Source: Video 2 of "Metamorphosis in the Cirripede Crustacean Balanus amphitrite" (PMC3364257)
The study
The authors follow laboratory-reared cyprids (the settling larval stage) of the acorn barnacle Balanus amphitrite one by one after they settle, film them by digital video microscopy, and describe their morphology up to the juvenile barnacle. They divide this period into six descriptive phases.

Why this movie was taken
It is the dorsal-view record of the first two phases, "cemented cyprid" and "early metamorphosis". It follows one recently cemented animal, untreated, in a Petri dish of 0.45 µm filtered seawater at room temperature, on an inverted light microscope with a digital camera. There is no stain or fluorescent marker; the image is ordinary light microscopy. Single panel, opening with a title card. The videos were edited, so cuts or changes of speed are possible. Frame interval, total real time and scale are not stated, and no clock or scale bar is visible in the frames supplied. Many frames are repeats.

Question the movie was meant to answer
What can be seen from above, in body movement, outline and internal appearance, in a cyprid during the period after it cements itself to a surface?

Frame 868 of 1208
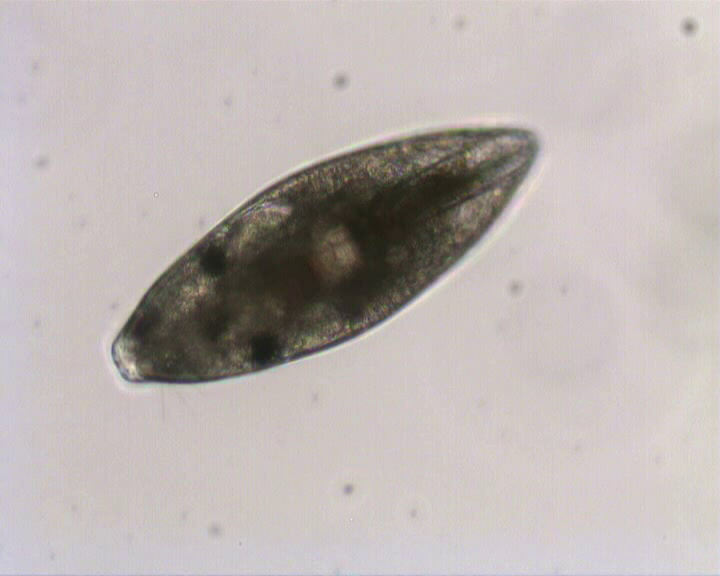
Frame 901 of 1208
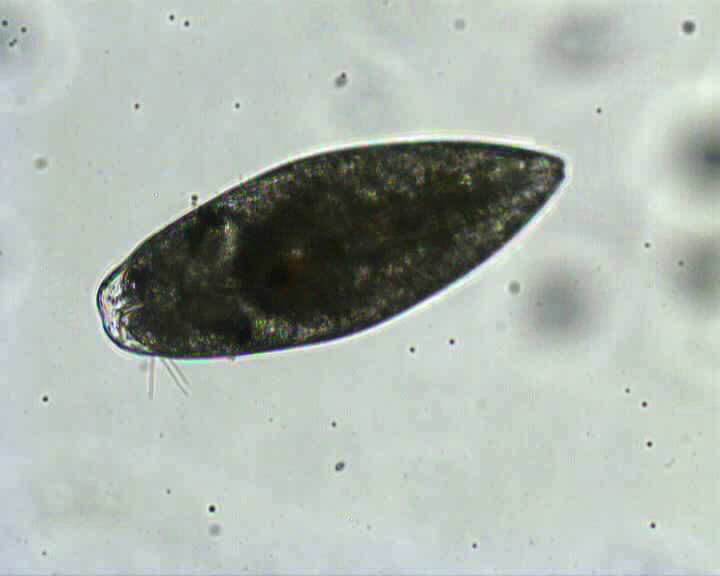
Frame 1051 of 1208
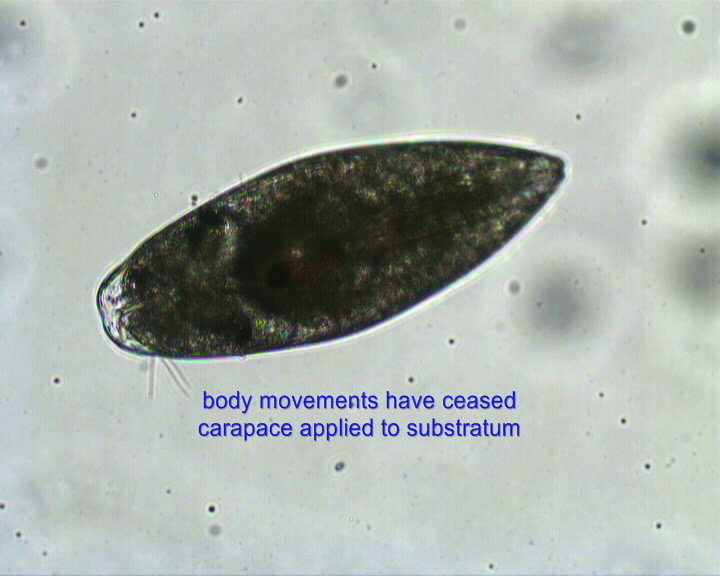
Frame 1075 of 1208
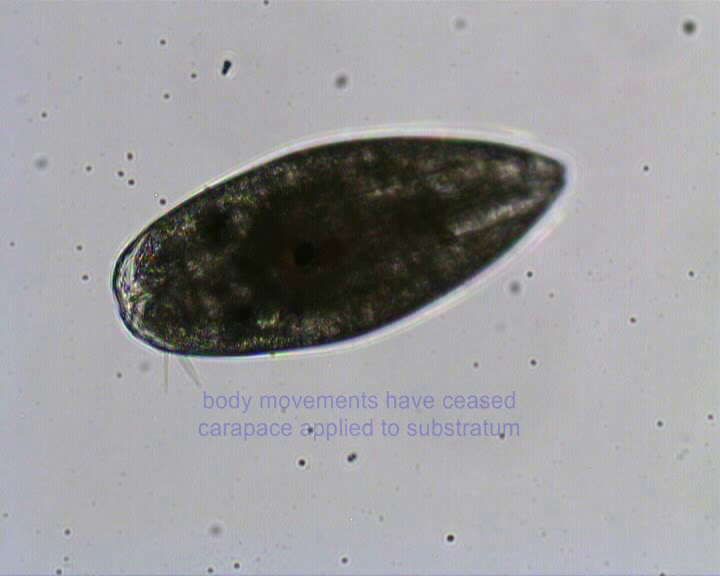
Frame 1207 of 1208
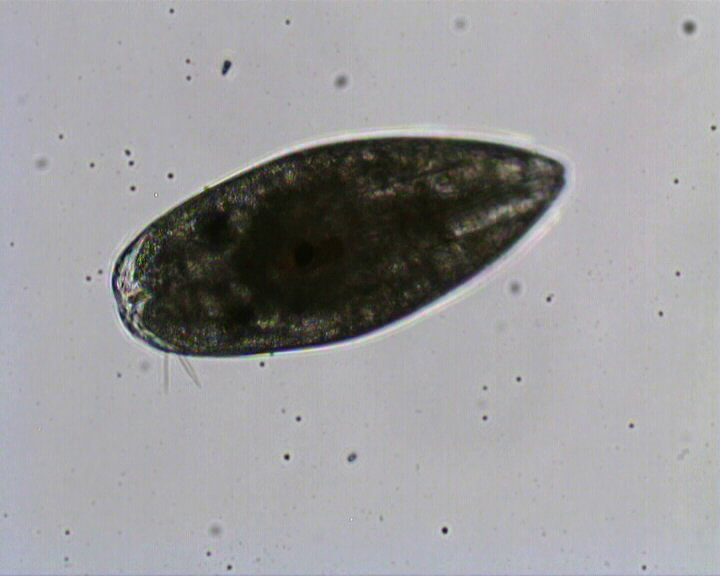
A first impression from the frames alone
Compound eyes lie closer together and farther inside the margin while the body becomes broader. In the 901-1071 clip both eyes sit close to the side margins. In the last clip they are about a seventh closer together (earlier estimate), although the outline has widened by about 7%. Simple flattening or valve spreading would not bring the eyes together, so tissue carrying the eyes may be retracting inward from the cuticle. The eye on the side opposite the front setae seems to move inward more than its partner. That could be uneven retraction or a partial roll. The authors caption only the broader outline.

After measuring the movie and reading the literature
Metamorphosing barnacle's eye spots appear closer as body widens
In one settled barnacle larva (1 of 1), the dark eye patches look closer together and farther from the body edge in the last clip than in the clip before it, while the body is wider, but how far they really moved depends on which part of each patch is compared.

A cemented barnacle cyprid carries two compound eyes that it will soon discard. The first reader noticed that, across the last cut of this movie, the eyes seem closer together although the body has broadened. What cannot be tested comes first: there is one animal, one unfilmed interval and no depth, and whether the same parts of the eyes are being compared across the cut is uncertain.

Part of the observation is solid. Between the clip ending at frame 1072 and that starting at 1075, body width rises from 184 to 197 pixels and each eye patch goes from 22-26 to about 42 pixels from its side margin. The approach of the eyes to each other is less secure. Whole-patch centroids fall from 106.8 to 88.9 pixels, and blur and threshold settings give 10-22%. But in the earlier clip each eye is a two-lobed patch. Its outer lobes lie 120 pixels apart and its inner lobes 95, against 91 for the single round blobs later. If the inner lobes are the true match, the change is only 5%, similar to the 4% shortening of the body. Position along the body favours the outer lobes, but not decisively. Relative to body width, spacing falls under every pairing.

A focus sweep within the earlier clip does not by itself reproduce the later value. A magnification change cannot shrink one distance and enlarge the other. A large roll does not fit the symmetric final position, though a sideways shift of a central dark spot leaves a small roll possible. Uneven movement of the two eyes is not supported.

The authors describe a fitting process: in phase 2 the front cavity is obliterated, the eyes are pushed beneath the body, and later they come out joined to the antennular cuticles. S3 and S5 show expelled eyes side by side. In Scalpellum the eyes move ventrally before shedding. An inward gathering of the eye complex is therefore plausible, about 0.55, but the cause is inferred; retraction from the side wall is not demonstrated. Figure 2 draws phase 2 smudges, apparently eyes, at the side margins, which fits the earlier clip and not the last. Figures 1, 3 and 4 do not settle it, and 0 of 4 other movies opened show both eyes from above at this stage.

Verdict: a modest, unquantified detail of a known process in one animal. Continuous z-stacks of several larvae would decide whether the eyes converge, sink or merely look different.

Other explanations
1. Different part of the pigment seen, or focus/lighting change at the cut: about 0.3. For: two lobes in B against one blob in C; inner lobes 95.2 px apart against 90.7; blur lowers B to 97.5 px at one setting. Against: C's blobs lie nearer the axial position of B's outer lobes without scaling; within B's focus sweep (sharpness 32 to 16) spacing never reaches C's value at matched settings; distance from the margin nearly doubles.
2. Widening of the outline with eyes nearly still in the middle: about 0.1. Half the gain in local width is about 9 px, roughly half of the 16-20 px rise in eye-to-margin distance; with inner lobes it could explain most of it.
3. Roll: about 0.05. A 17% shortening needs about 34 degrees and should not leave the eyes symmetric (-44.7/+44.2) in a wider outline. Against me: a central dark spot, possibly the nauplius eye, shifted about 10 px sideways relative to the eye midpoint, so a small roll is possible; with the -5% estimate, a roll of about 18 degrees would suffice.
4. Magnification change: under 0.03 as sole cause, since width grows while eye spacing shrinks; no scale bar or usable landmark tests it.
5. Rear end rising (pitch): may explain the 4% shorter length, not the left-right spacing.

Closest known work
Nearest other paper: PMC5842884 (Scalpellum scalpellum, opened at the eye and carapace passages): eyes start antero-laterally and 'have moved more ventrally' before being shed, indicating that ecdysis is near. Same kind of pre-shedding eye displacement; differs in species, days instead of hours, and ventral direction without measurement.
Source: PMC3364257 (opened): eyes pressed beneath the body, then expelled linked; no left-right measurement in the passages read.
PMC10267106 (opened in part): cypris eyespot remnants at the base of the juvenile shell.
PMC7540746 (opened in part): nothing on eye movement in the passages returned.
Left as new: only a projected left-right change, in 1 animal, of uncertain size. Older anatomical literature outside open PubMed Central was not checked.

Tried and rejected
The a check outline cut into the bright front cap in A and B, so front-based distances were discarded; the a check hull gave length but an unstable B width (sd 8). Specks shared across the cut look like optics dust and give no scale check. Uneven retraction was tested and dropped. My first reading, a secure 10-22% approach, was narrowed after the lobe test. S4 and S5 and Figs. 1 and 3 were searched for a second case and gave none.

